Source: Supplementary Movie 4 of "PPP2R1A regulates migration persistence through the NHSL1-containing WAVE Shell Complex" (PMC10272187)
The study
The authors study the RAC1-WAVE-Arp2/3 pathway, which builds the branched actin networks of lamellipodia in migrating cells. They ask whether PPP2R1A, a scaffold subunit of the PP2A phosphatase complex that they found among partners of the WAVE complex subunit ABI1, has a role in cell migration.

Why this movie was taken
It extends the study from a non-transformed mammary line on a flat surface to an invasive human breast cancer line, MDA-MB-231, in 3D. Cells are sandwiched between two layers of collagen type I gel (2 mg/ml). Left panel: cells transfected with control siRNA (si CTRL). Right panel: cells transfected with a pool of siRNAs against PPP2R1A (si PPP2R1A). Greyscale transmitted-light images, 20x objective, no fluorescent marker; cells lie at different depths, so some are out of focus. One frame every 10 min; the printed clock runs from 00:00 to 11:50 h. Recording of such assays began about 24 h after seeding. Scale bar 40 µm.

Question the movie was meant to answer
How do the shape and movement of MDA-MB-231 cells in a 3D collagen gel compare between control and PPP2R1A siRNA?

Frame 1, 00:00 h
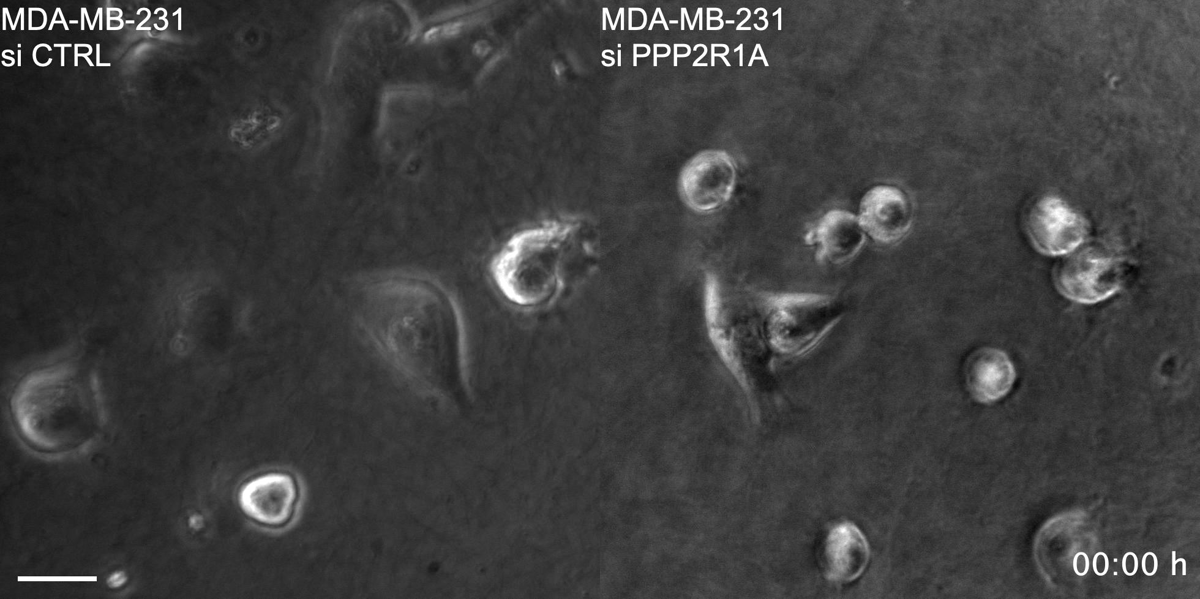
MDA-MB-231 cells are mesenchymal-like, invasive breast cancer cells, here embedded between two layers of fibrillar collagen I. To move, such a cell grips fibres through integrins, pushes out protrusions, pulls with actomyosin and squeezes or digests its way through the mesh. Active RAC1 switches on the WAVE complex, which makes Arp2/3 nucleate the branched actin that drives broad protrusions. When that drive is weak, cells in 3D can instead stay round or move by contractility and blebs. The experiment asks whether PPP2R1A, the PP2A scaffold found with the WAVE subunit ABI1, is needed for this protrusive mode.

About a day after seeding, the control cells are mixed: one is widely spread, with a smooth curved margin and a pointed end, others send long processes through the gel, and several are still compact, one with a ruffled or blebbing side. Most PPP2R1A-siRNA cells are round, roughly 25 µm across, a few with irregular, bleb-like margins, but an angular, spread pair shows that elongation is still possible, perhaps because knockdown varies between cells. Roundness could also reflect division, poor attachment or dying cells, and few cells are in view. One frame shows shape only; movement and persistence remain to be seen.

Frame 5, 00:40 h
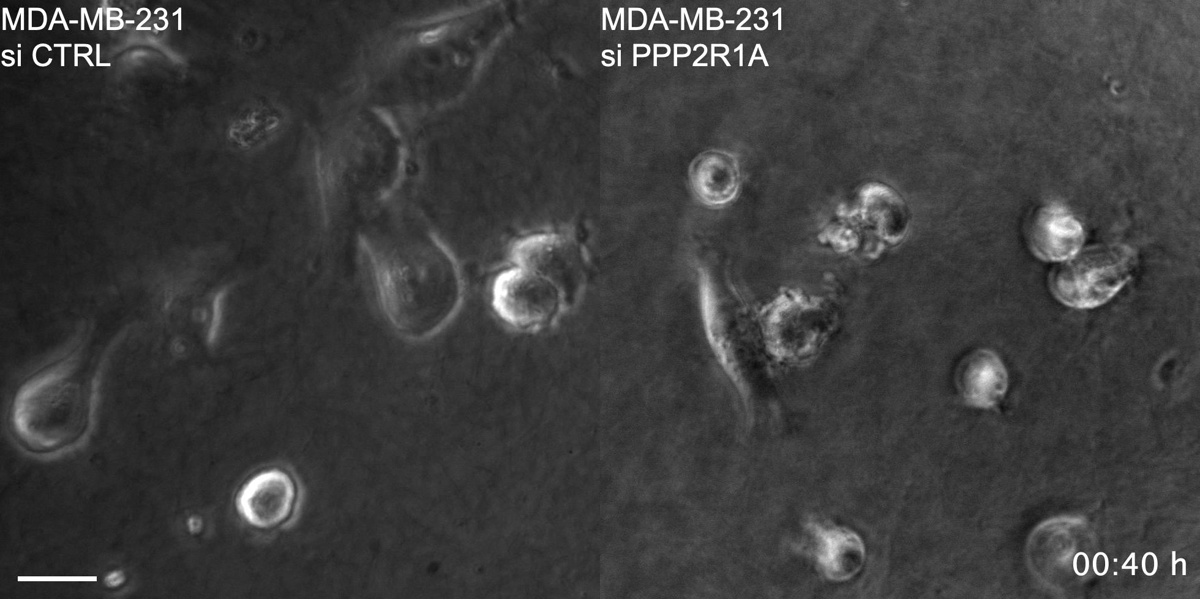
Control cells keep rebuilding their polarity over these 40 min. The widely spread cell loses its pointed end within 10 min, rounds up briefly, then forms a new taper on the opposite side with a broad convex edge facing away from it. The cell at the far side becomes a teardrop with one narrowing end, and between the two a flatter cell, faint and out of focus at first, sharpens a curved outer edge of its own. The angular process above is remodelled into a curved edge. Turnover this fast probably reflects actin assembly at broad edges plus actomyosin pulling at tapered ends. The compact ruffled "cell" of the first note now resolves into two touching bodies, either neighbours or recent daughters.

Most PPP2R1A-siRNA cells stay round and nearly in place, yet their surfaces are active: one touching pair becomes lobed, and the lowest cell extends a short irregular protrusion. One of the two spread cells loses its point between 20 and 30 min and rounds up with a rough, bleb-like margin, while its partner stays elongated. Contractility outweighing adhesion or protrusion could explain this, but so could entry into mitosis or early apoptosis.

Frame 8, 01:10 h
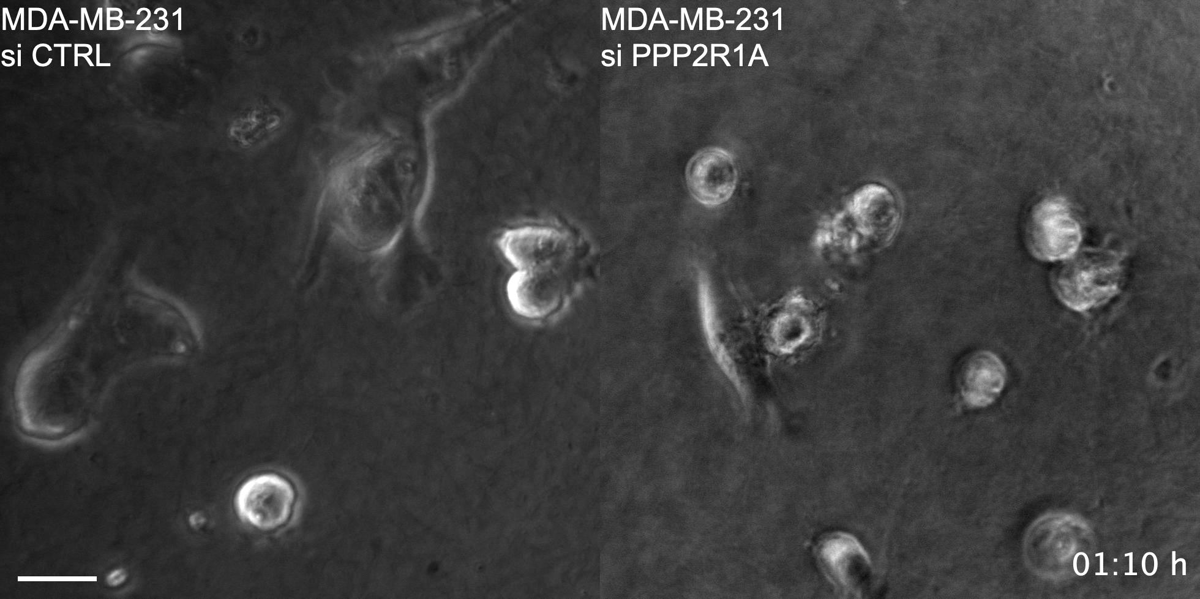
The control cells are reversing and re-aiming their polarity, not holding one direction. The widely spread cell first narrows to a point at its free end, then moves about 40 µm in 30 min toward its tapered side until it overlaps the neighbour above, leaving a faint fan of uncertain origin behind. Its broad edge at 00:40 was therefore a rear, and the taper led. Grip at the taper with actomyosin release of the rear probably drives this, though the two overlapping cells are hard to separate. At the far side, the flatter cell spreads a curved, lamella-like edge and meets the teardrop cell, so their outlines now look continuous. Branched actin assembly would suit such broad edges. The compact pair stays joined.

The PPP2R1A-siRNA cells mostly stay put. The lowest cell withdraws its short protrusion by 01:00, then elongates the other way, so polarity is not abolished. The recently rounded cell shrinks further with a ragged margin, consistent with continued contraction or early apoptosis; mitosis remains possible. Its elongated partner barely changes.

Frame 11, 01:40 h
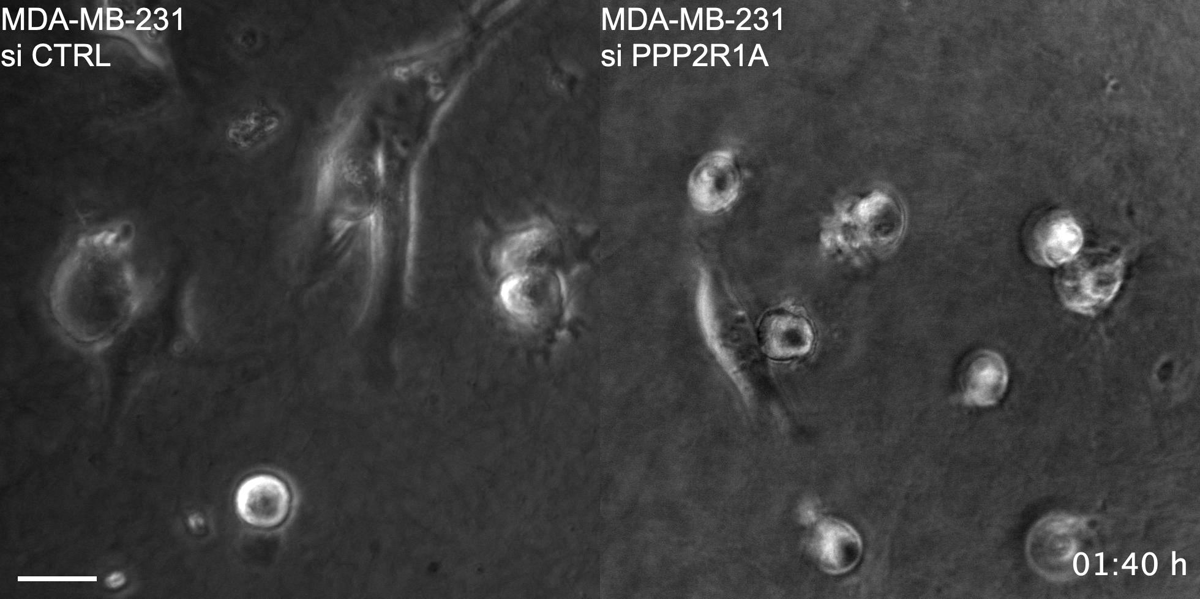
The control teardrop cell hauls its body through the gel. The inner margin where it meets the flatter cell is drawn into strands by 01:30, then its body jumps roughly 45 µm toward its narrow end in the last 10 min and rounds up, with knobbly protrusions ahead. The flatter cell stays where it was, keeping its curved outer edge and a thin wedge pointing the other way, so the two are touching cells. Sudden release of adhesions under actomyosin tension probably drives this jump, and the narrow end was the leading or anchoring side. Below the overlapping control cells two long parallel edges lengthen, either their processes or the flanks of another cell, while one body of the compact pair sprouts short irregular projections.

The PPP2R1A-siRNA cells remain largely in place. The lowest cell rounds up, flipping its small rough protrusion to the opposite side again, so protrusion starts without becoming sustained elongation. The ragged cell gains a cleaner outline but is smaller, roughly 27 µm across against 35 µm at 00:30; either recovery or apoptotic shrinkage fits.

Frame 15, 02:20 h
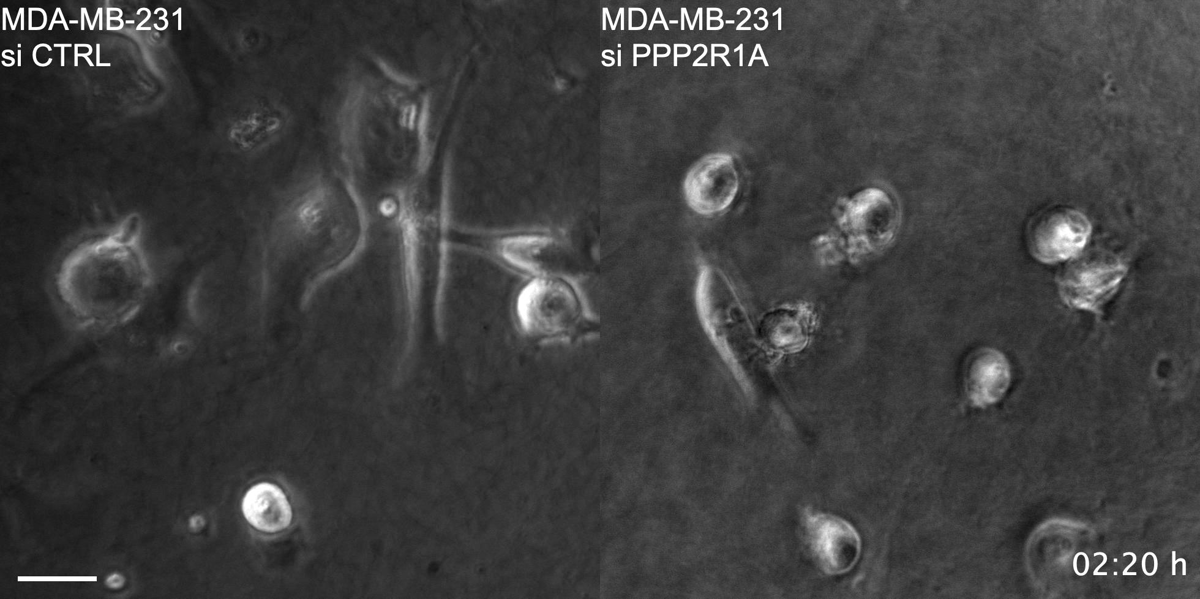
The control cells separate, re-aim and probe the gel. The overlapping cells resolve: the formerly widely spread cell peels away from its neighbour from 01:50, opening a gap of about 20 µm below where they still meet, and forms a smooth convex edge with a pointed lower corner. The long parallel edges now look like the two flanks of a third, spindle-shaped cell lying beside the upper neighbour. A small sphere at the parting site may be a bleb, shed membrane or debris. One body of the compact pair turns its short projections into a single process, roughly 40 µm long, that meets or crosses the spindle cell by 02:10, while its partner rounds up. Actin-driven extension anchored on collagen probably explains this. The jumped cell stays round with one stubby projection, so that jump did not start sustained migration, while the flatter cell beneath it stretches a thin taper the other way.

The PPP2R1A-siRNA cells still show surface activity with little displacement: lobes persist, and the lowest cell makes only a short taper. The spindle-shaped cell slowly lengthens its lower process by about 10 µm. The shrunken cell becomes ragged again, so early apoptosis remains possible.

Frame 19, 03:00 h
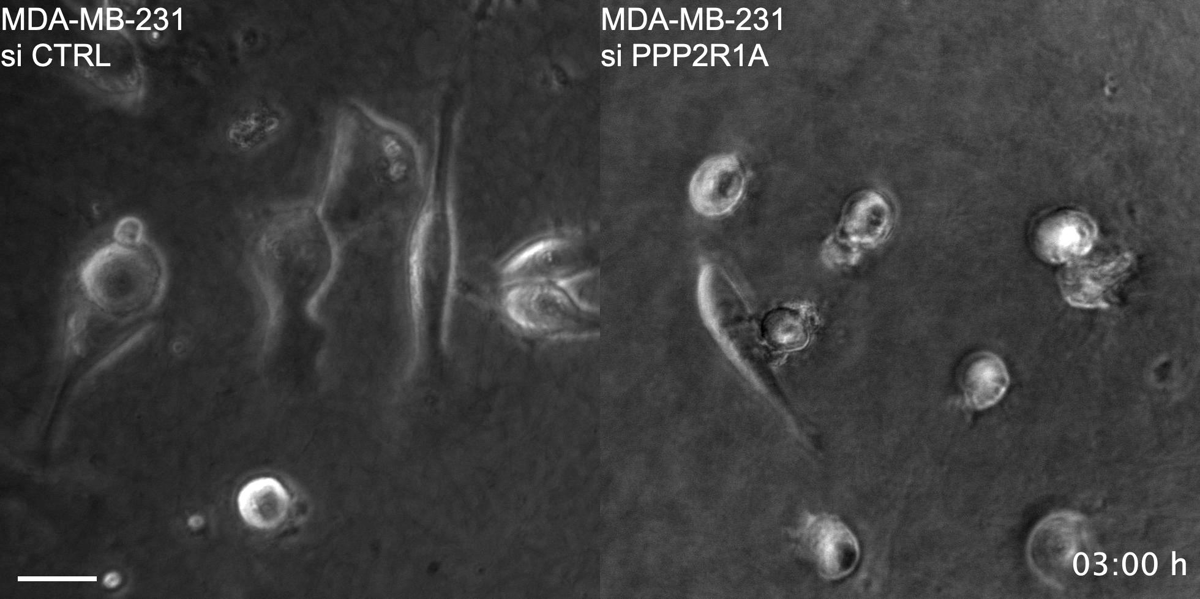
Control cells swap short-lived protrusions for elongated shapes. The flatter cell pressed against the jumped cell draws itself into a long taper, its two edges converging by 02:40, and spans roughly 90 µm from blunt end to tip by 03:00. The taper could be a new protrusion along collagen or an anchored end under tension. The jumped cell stays compact beside it, and its stubby projection rounds into a sphere that is pinching off. The widely spread cell loses its smooth convex edge and lengthens downward between two wavy margins, still touching its upper neighbour.

The compact pair's process withdraws by 02:30, a blunt front reaches out again by 02:50, then both bodies taper side by side. Such repeated probing suits actin-driven extension with weak anchorage. The spindle cell keeps its long, straight shape.

PPP2R1A-siRNA cells barely shift: one cell's lobes shrink and the lowest cell's rough taper fades and returns. The ragged cell, now about 22 µm across, hardly changes in outline or texture, which favours dying over recovering. The elongated cell keeps its spindle shape, so elongation alone does not produce translocation here.

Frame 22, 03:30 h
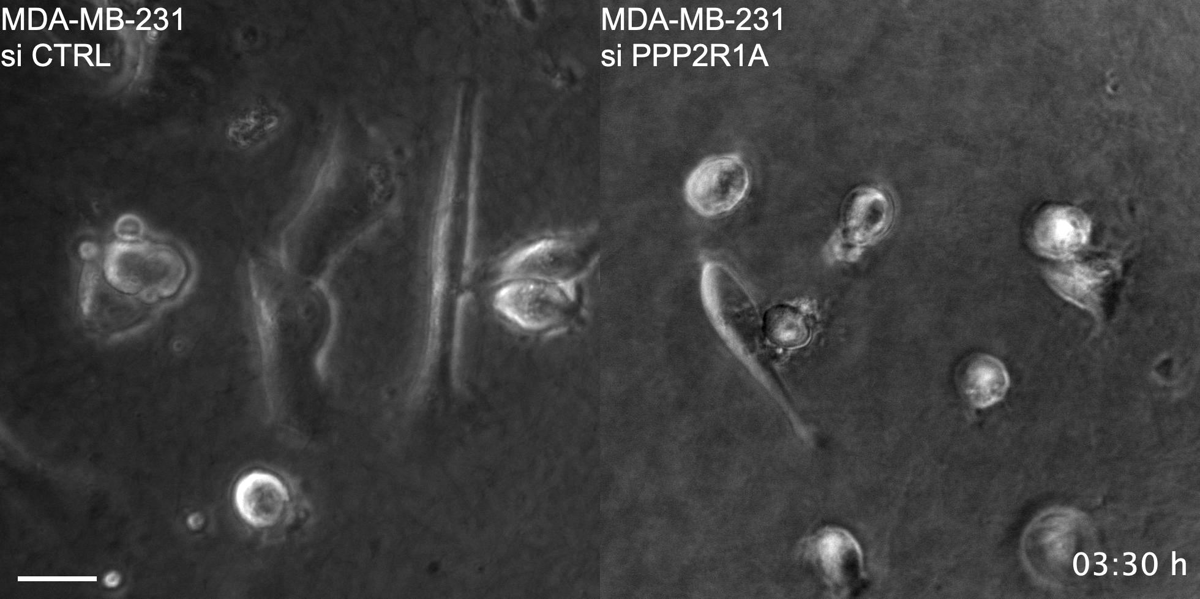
The flatter control cell beside the jumped cell loses its long taper abruptly. The taper still stands at 03:10, but by 03:20 its tip has recoiled by roughly 50 µm and the cell has collapsed into a broad, curved skirt under its round neighbour. At the same moment several blebs bulge from the round cell's opposite side, and its body shifts about 10 µm. This favours an anchored end under tension: its grip on collagen probably failed, and the recoil may have jolted the round cell, where actomyosin pressure pushed membrane off the cortex. By 03:30 the blebs have merged or retracted, leaving a lobed body.

The upper neighbour narrows and draws away from the spindle cell, opening a gap but keeping its contact with the widely spread cell, whose flanks lengthen and straighten. The spindle cell slims and shifts about 10 µm sideways to meet the tapered tips of the compact pair, so traction between them is possible.

Among PPP2R1A-siRNA cells, the lobed companion of one round cell gathers into a short point, and the lowest cell's rough side shrinks. The others hardly move, so shape remodelling still yields little displacement.

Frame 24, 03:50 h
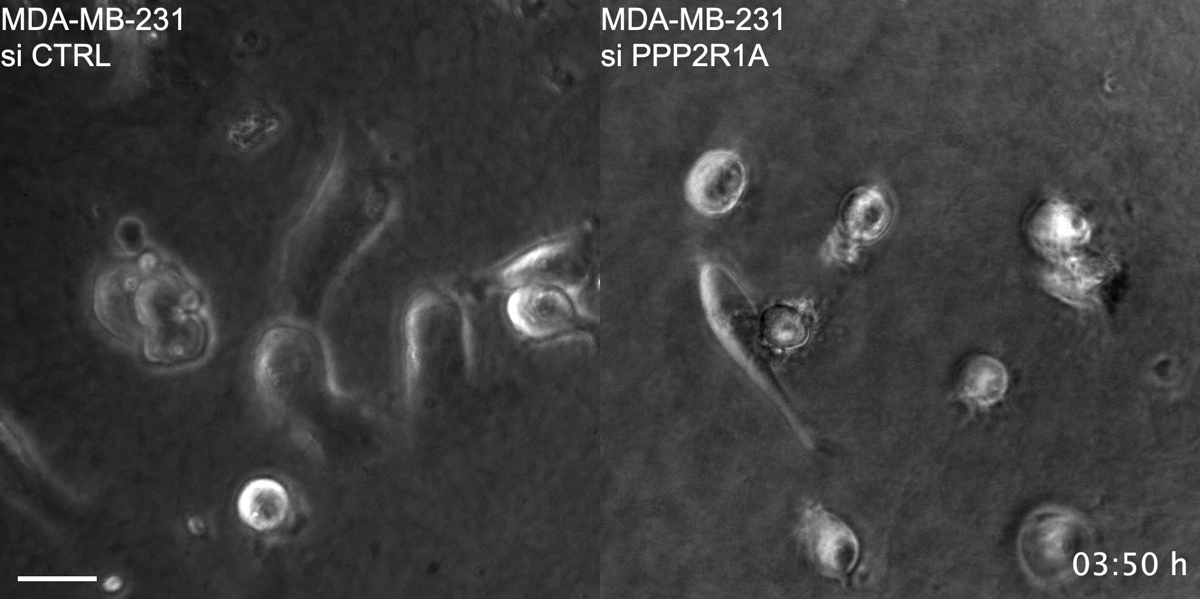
Two control cells abruptly let go at one end and shift toward the other. The spindle cell pulls in its upper arm by about 80 µm within 10 min, then another 20 µm or so, leaving a smooth domed edge while its lower flanks stay in place. The widely spread cell more slowly draws its upper end into a similar dome and splays its lower side toward the spindle cell. Loss of collagen grip followed by actomyosin contraction probably drives the retraction. The domes look like rears, with thin fronts possibly below, but net advance is not yet shown. The upper neighbour lengthens to follow the spread cell, keeping contact.

The jumped cell becomes strongly lobed against its flatter companion instead of repolarising, so high cortical contractility remains plausible, and it leaves the pinched-off sphere behind in the gel. In the compact pair, one cell elongates while its partner rounds.

Among PPP2R1A-siRNA cells, the lobed companion loses its point and the lowest cell extends another short, rough taper. The spindle-shaped cell keeps both ends anchored, with none of the large-scale retraction seen in controls.

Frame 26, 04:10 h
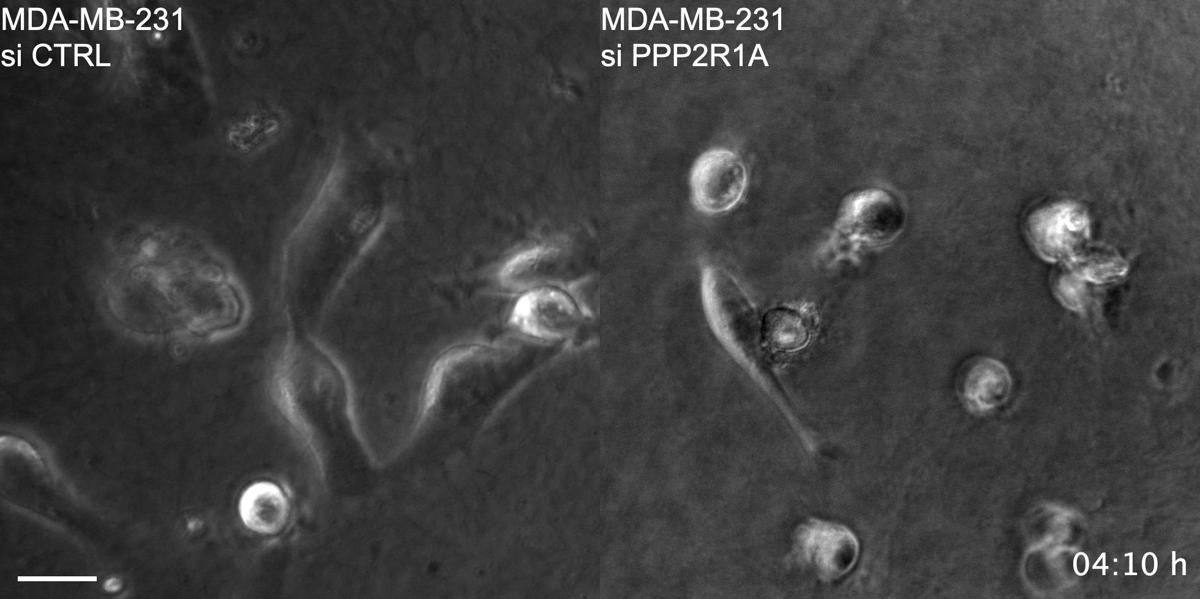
The control cells turn their recently rounded ends back into extensions. The widely spread cell is a swollen dome at 04:00, then within 10 min narrows to a point where it meets its upper neighbour and lengthens its lower flanks. The spindle cell's dome first tilts, then by 04:10 becomes a process of roughly 40 µm reaching the round body of the compact pair. Actin-driven protrusion along gripped collagen, perhaps guided by cell contact, probably drives this, though the round cell may have extended part of the bridge. Its elongated partner shortens. The lobed cell and its flat companion smooth into one blurred, overlapping outline displaced about 15 µm, so contractile blebbing may be easing.

Among PPP2R1A-siRNA cells, the round cell with the lobed companion changes abruptly: compact and still shrinking at 04:00, it bulges a smooth, phase-dark swelling by 04:10. Loss of refractile contents after shrinkage suggests failing membrane integrity in a dying cell; a giant bleb is the alternative. The large round cell near the bottom edge becomes two adjoining round bodies, perhaps division, a large bleb or overlapping cells separating. The spindle-shaped cell stays anchored; the rest barely move.

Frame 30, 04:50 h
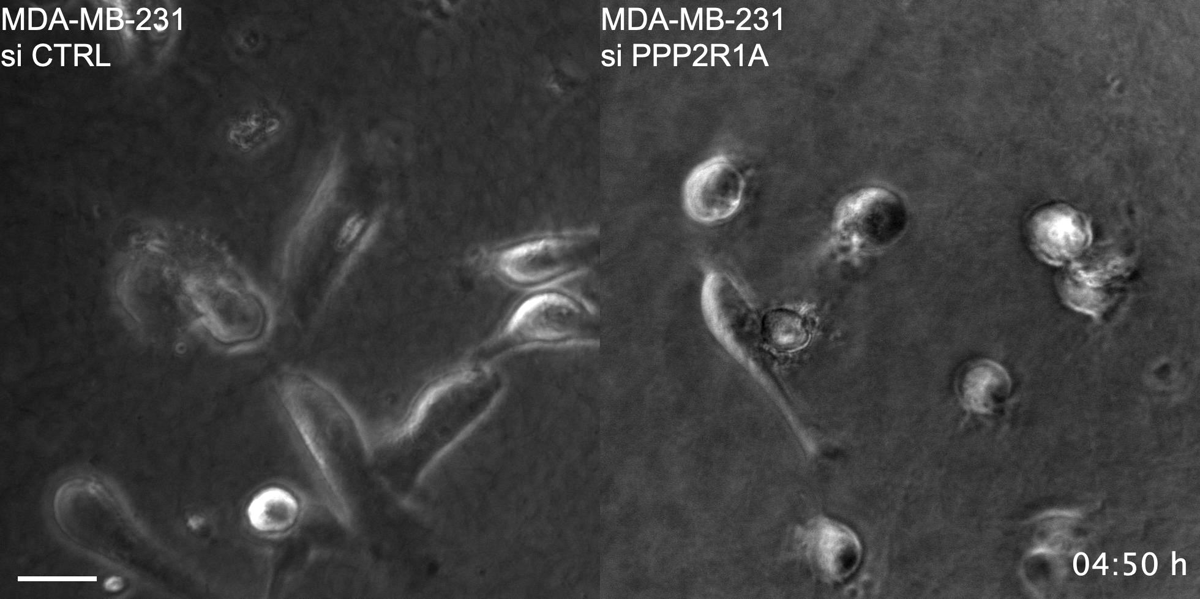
The control cells now turn shape change into real displacement. A cell at the near edge of the field glides about 40 µm over the interval, its smooth dome trailing behind two long flanks, so here the dome is a rear. The widely spread cell stretches its upper contact to a thread by 04:40, then releases it and rounds that end, while its lower tip advances about 20 µm. The spindle cell similarly withdraws its bridge to the compact pair and extends its lower flank. Front protrusion plus actomyosin-driven rear release probably moves these cells. The bright round cell between them, compact since the start, is beginning to spread: from 04:20 a dark process runs from its base toward the near edge, with a thin sheet beside it. Both members of the compact pair taper, one toward the retreating spindle cell. The overlapping round and flat cells shift roughly 10 µm, leaving a ruffled margin behind.

PPP2R1A-siRNA cells keep remodelling almost in place. The phase-dark swelling enlarges without retracting, unlike a normal bleb. The spindle-shaped cell broadens at its upper end but holds its lower anchor. The two adjoining bodies near the bottom edge blur into an irregular outline rather than separating cleanly, which weakens division as an explanation.

